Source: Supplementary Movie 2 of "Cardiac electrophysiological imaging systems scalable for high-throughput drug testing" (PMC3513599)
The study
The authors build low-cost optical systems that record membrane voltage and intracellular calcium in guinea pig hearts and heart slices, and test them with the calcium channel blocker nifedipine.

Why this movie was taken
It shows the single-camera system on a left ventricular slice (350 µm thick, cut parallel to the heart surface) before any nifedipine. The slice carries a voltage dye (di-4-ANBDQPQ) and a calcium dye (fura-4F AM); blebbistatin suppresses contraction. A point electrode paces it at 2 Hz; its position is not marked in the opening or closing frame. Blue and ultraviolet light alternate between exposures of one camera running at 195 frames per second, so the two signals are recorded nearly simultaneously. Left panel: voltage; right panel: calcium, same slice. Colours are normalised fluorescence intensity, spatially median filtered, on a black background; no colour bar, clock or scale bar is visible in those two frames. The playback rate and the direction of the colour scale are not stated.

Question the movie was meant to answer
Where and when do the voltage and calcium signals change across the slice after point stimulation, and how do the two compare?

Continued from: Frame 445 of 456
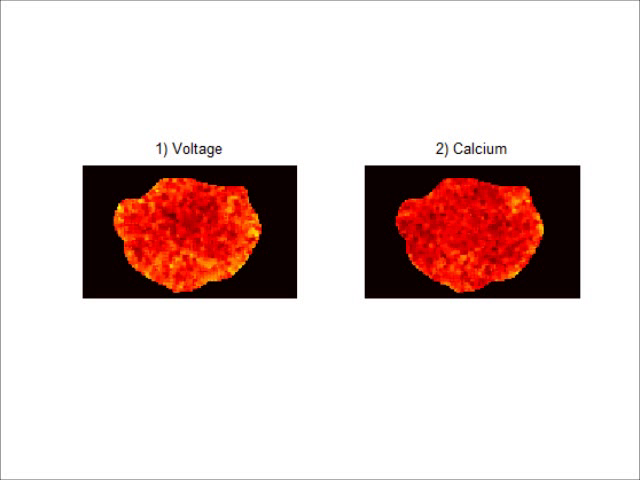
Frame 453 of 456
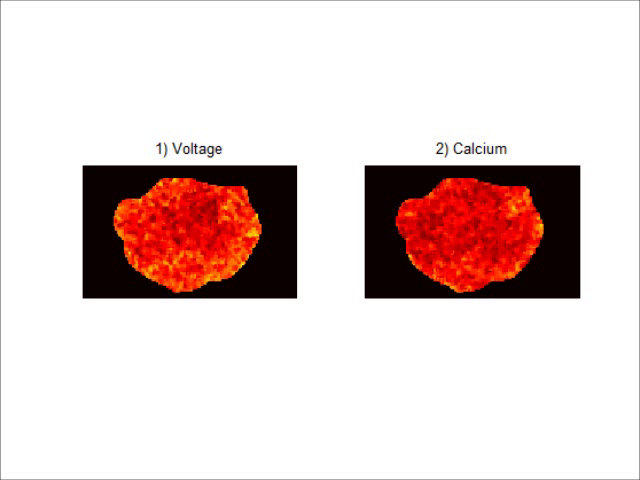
The myocytes stay in diastole to the end of this interval, with no second paced beat. The slight voltage excess along the left margin and in the lower muscle weakens rather than growing into a front, and calcium in the lower left shows no broad rise. This supports flicker or weak edge signal over early excitation. Calcium at the upper-right shoulder still fluctuates in place, without spreading release.

The movie therefore shows one complete beat. Depolarisation spread from the lower left toward the upper right, calcium rose behind it, and both recovered in roughly the same order, with calcium outlasting voltage. That sequence fits L-type entry triggering sarcoplasmic reticulum release, followed by slower clearance through SERCA and sodium-calcium exchange, with dye unbinding possibly lengthening the tail. The maps do not separate these mechanisms; nifedipine would test the L-type step.

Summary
Ventricular myocytes pass excitation through gap junctions. Depolarisation opens L-type calcium channels, and the calcium entering triggers sarcoplasmic reticulum release. Times below are frame numbers. Each sample is held for five frames. A 10 ms voltage-calcium pair per sample would put a second 2 Hz beat near frame 343, and none appears, so a sample is probably one 5 ms exposure and a frame about 1 ms. The whole movie would then last about 470 ms, just under one cycle.

The slice rested until about frame 95. By frame 102 the lower-left myocytes were depolarising, and by frame 112 a diagonal front was moving toward the upper right. Most of the muscle was depolarised by frame 127, with calcium rising behind. Calcium peaked around frame 167; by frame 187 voltage was in plateau and calcium was already easing in the lower left.

By frame 247 both signals had fallen to about two thirds of their rise, lowest in the left and lower muscle. Most of the interior had repolarised by frames 307 to 332, while calcium, presumably cleared by SERCA and sodium-calcium exchange, had lost about nine tenths of its rise by frame 377 and crept down to the end. The slice stayed in diastole to frame 453. The movie shows one complete beat.

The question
The movie answers the spatial question clearly and the timing question partly. Voltage reached half its rise near frame 99 at the lower left and near frame 134 at the upper right, suggesting, without proving, an electrode near the lower-left margin. Calcium followed the same path about 9 frames later almost everywhere (range about 6 to 12). That is under two samples. The signals come from alternate exposures and neighbouring samples appear smoothed in time, so the delay is imprecise. Upstroke-to-upstroke delay measured faster in other guinea pig slices was about 2 ms (PMC4551126).

Recovery ran roughly in activation order. At half recovery the two signals nearly coincide, and in the lower left calcium does not lag at all. The clear calcium lag, about 30 frames, appears at 80% recovery. Normalisation prevents comparison of absolute amplitudes, and one beat cannot show repeatability.

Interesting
The lower-right rim shows a clear calcium transient but no resolvable voltage change. Cells that release calcium in step with their neighbours were probably excited, so weak voltage signal is likelier than depolarised, injured muscle, although light scattered from adjacent tissue could also contribute. The upper-right shoulder differs: its calcium is high at rest and rises late and little, so injury there remains possible. Un-normalised traces, edge microelectrodes and a cell-death stain would test it.

Repolarisation followed activation because action potential duration hardly varied: half-rise to 80% recovery took about 160 to 185 frames where the signal was strong enough to measure, with no trend along the activation path. Pacing from the opposite side would show whether the order reverses. In other slices the duration pattern itself depended on pacing site (PMC4551126), so one site cannot give the intrinsic map.

Calcium in the right-hand muscle kept falling after voltage had levelled (frames 332–377). Slow clearance or slow dye unbinding could explain this; the lag is clear, its cause uncertain. A lower-affinity dye, and SERCA or sodium-calcium exchange inhibition in separate slices, would help distinguish them.

